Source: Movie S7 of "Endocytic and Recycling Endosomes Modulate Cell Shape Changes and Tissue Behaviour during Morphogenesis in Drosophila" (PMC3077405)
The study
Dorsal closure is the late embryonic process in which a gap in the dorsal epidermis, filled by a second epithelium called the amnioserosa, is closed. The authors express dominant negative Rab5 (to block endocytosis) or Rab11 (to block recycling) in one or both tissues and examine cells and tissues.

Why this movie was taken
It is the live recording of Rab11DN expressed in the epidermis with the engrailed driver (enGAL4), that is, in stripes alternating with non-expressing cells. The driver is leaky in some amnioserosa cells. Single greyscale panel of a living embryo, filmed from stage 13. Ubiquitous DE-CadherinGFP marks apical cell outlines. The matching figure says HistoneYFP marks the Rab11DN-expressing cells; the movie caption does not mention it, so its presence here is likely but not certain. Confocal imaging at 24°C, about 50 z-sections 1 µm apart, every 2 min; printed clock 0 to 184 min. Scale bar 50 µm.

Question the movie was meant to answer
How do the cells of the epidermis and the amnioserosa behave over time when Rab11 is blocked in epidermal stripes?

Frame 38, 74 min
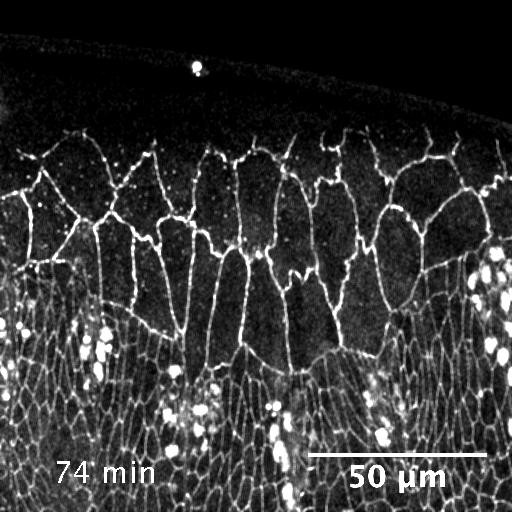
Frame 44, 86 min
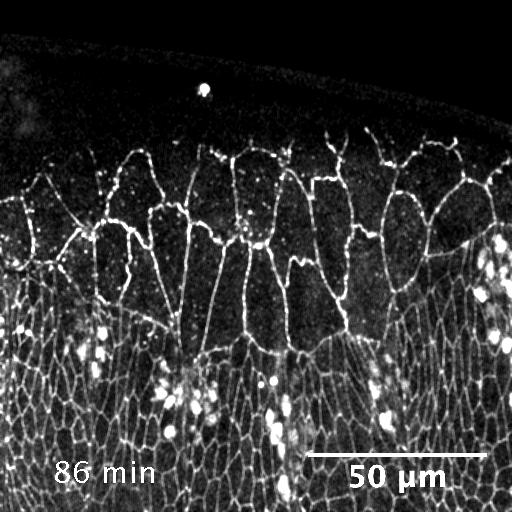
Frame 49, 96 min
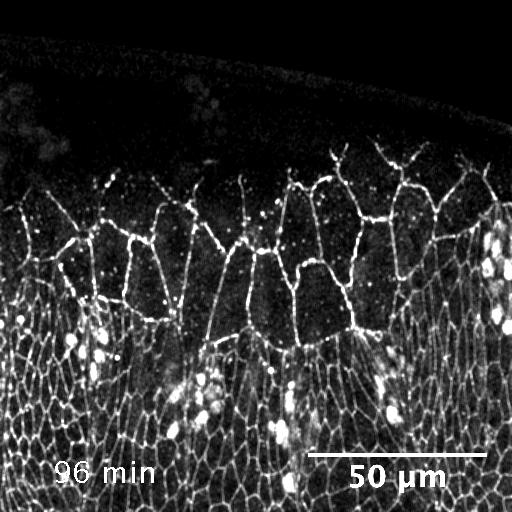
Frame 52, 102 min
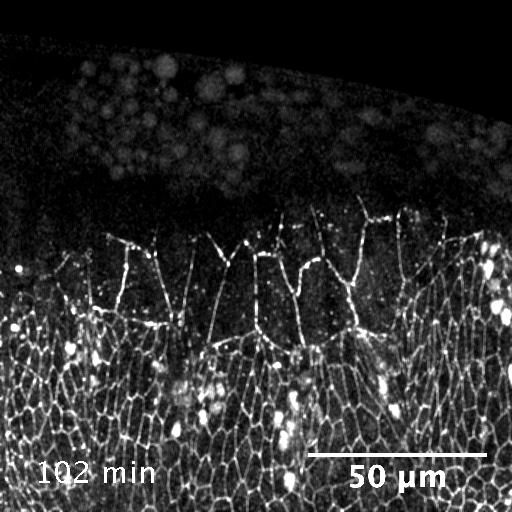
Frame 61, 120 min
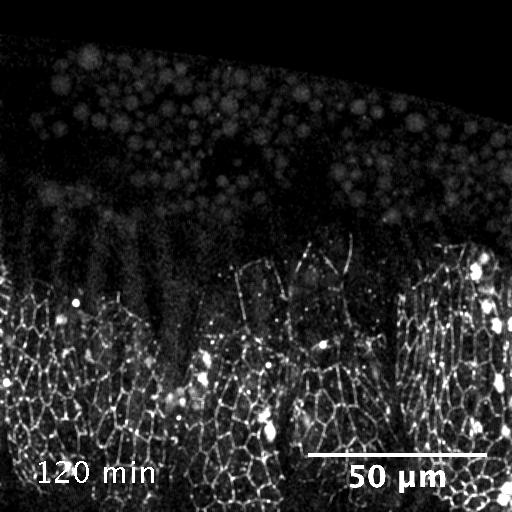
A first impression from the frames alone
Yolk appears as a spreading patch while amnioserosa outlines are lost, which a simple focus shift explains poorly. Seen: a faint granular patch appears at one end by about 78-86 min. A second patch appears over mid-field at 96-98 min, and granules fill the gap by 102-104 min. Over the same interval amnioserosa outlines vanish, earliest toward that end, while epidermal junctions stay sharp. Inference: in a lateral view, a deeper stack should reveal more of the dorsal sheet together with yolk. Gaining yolk while losing the sheet suggests local rupture, detachment, or yolk pushing through or up against the amnioserosa from about 80-96 min. That would put the failure before the epidermal clefts. The notes read this mainly as lost depth. Rolling, or a dorsolateral mount with the sheet above the first slice, remains possible.

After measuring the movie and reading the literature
Yolk floods the gap as covering sheet disappears
In one fly embryo with membrane recycling blocked in stripes of skin, yolk spread through the space along the back within about eight minutes while outlines of the thin covering sheet were lost, most likely because that sheet or its border broke out of view.

During dorsal closure the amnioserosa covers the yolk. In this recording of one embryo with Rab11DN in epidermal stripes, a dark band lies between the last visible amnioserosa outlines and the arc of the egg membrane. The decisive test, a cross-section through the original stack, cannot be run; only the projected movie exists here. What follows is one event in one embryo.

Granules do fill most of this band. A hazy patch grows at the left border from about 76 to 86 min. At 96-98 min a compact cluster appears over mid-field, reaching the membrane arc. At 100 min the signal to its right is streaked along the gap (coherency 0.39, against at most 0.19 in neighbouring frames), which I read as flow during the scan. Median mid-field intensity rises from 0.6 to 17.7 between 94 and 102 min. Amnioserosa outlines disappear over the same minutes, by eye earliest on the left. My outline threshold does not prove that order, because it also jumps on the right at frame 51.

A large focus shift is unlikely, as the membrane arc moves at most two pixels over frames 47-53. A small one is not excluded, because the arc responded by only one to four pixels to a clear acquisition change near frame 72. Left tissue moves ventrally as the far right moves dorsally, which looks like recoil, but movement of the same size occurred near frame 21, so it adds little.

The best reading, about 75%, is that the dorsal sheet or its border broke out of view and yolk escaped beneath the egg membrane. A thinned, unlabelled sheet still covering the yolk remains the main rival. Some outlines may have sunk or dimmed. The cleft near x=390 darkens from about frame 55, after the yolk, but the first break is unseen, so order is known only in this field. Whether Rab11DN caused this break is untested.

The paper already reports disrupted amnioserosa and detaching epidermis, with dorsal holes and grooves in 87.3% of embryos as embryonic lethals. Figure 3F skips from 60 to 120 min and crops the band; I found no mention of yolk. Tearing is known for other genes and yolk autofluorescence is documented. Five other movies, none of this genotype, show no flood in sampled frames. What is left as new is the timing of yolk spread in one embryo. Separately, frames 83-93 repeat 72-82 exactly under new clock times.

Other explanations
1. Yolk bulging under a thinned but continuous AS that has lost visible cadherin (about 12%). For: cadherin puncta increase by eye and the gap darkens before yolk; no membrane marker; slow retreat beforehand. Against: streaking and granules reaching the egg membrane. Not excluded.
2. Stack or focus shift (about 6%). For: dimming after frame 51; the arc is an uncalibrated ruler. Against: arc stays within 2 px over frames 47-53; patchy, streaked arrival; the sheet is lost, not extended.
3. Roll of the embryo (about 4%). For: left tissue moves ventrally. Against: the far right moves dorsally in the same frames. Such opposite motion also occurred earlier without yolk, so this is modest evidence.
4. Other artefact: bleaching, saturation or splice at these frames (about 3%). Against: granule signal appears rather than fades, and no repeats at frames 38-58.
Separate question of cause, within the rupture reading: light damage or compression rather than Rab11DN. For: one embryo, puncta beforehand, general decline later. Against: most embryos of this genotype in the cuticle count fail, and five other filmed embryos showed no flood in sampled frames. Perhaps 15-20% as a contributor; untested.

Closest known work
PMC3077405 (source, opened): nearest; same embryo, reports AS disruption and epidermal detachment. Left as new: the timing and pattern of yolk spread (94-104 min) and its precedence over the in-field cleft, in 1 embryo.
PMC9553006 (opened, passages): septate-junction mutants; epidermis tears from AS late in closure, reduced E-cadherin, filmed live. Same kind of failure, different genes; no yolk passage returned.
PMC10803605 (opened, passages): JNK/integrin mutants; AS and epidermis tear apart; AS-yolk adhesion needed for AS integrity. No Rab11 or yolk flood in passages read.
PMC4718732 (opened, passages): crumbs; AS defects with disrupted junctions, and green autofluorescent yolk granules in DE-cad::GFP movies.
PMC9148979 and PMC3140500 (searched within): nothing on yolk escape or rupture returned.
PMC3920512 (abstract only): Rab11 and beta-PS integrin adhesion; not opened.

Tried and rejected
Blob counting: rises 86 to 242 over frames 48-53 but starts at 44-86 and rises to 151 in S5, so not specific. Gap-fraction threshold: noisy before frame 49, replaced by intensity. Recoil as stand-alone proof: rejected, matched near frame 21. Arc position as a precise depth ruler: rejected, since its variation over frames 37-60 (1-3 px) is close to its response to the change near frame 72 (1-4 px). Top-outline threshold as a left-to-right order test: inconclusive, jumps everywhere at frame 51. Frames 83-93 as later stages: rejected, copies of 72-82.

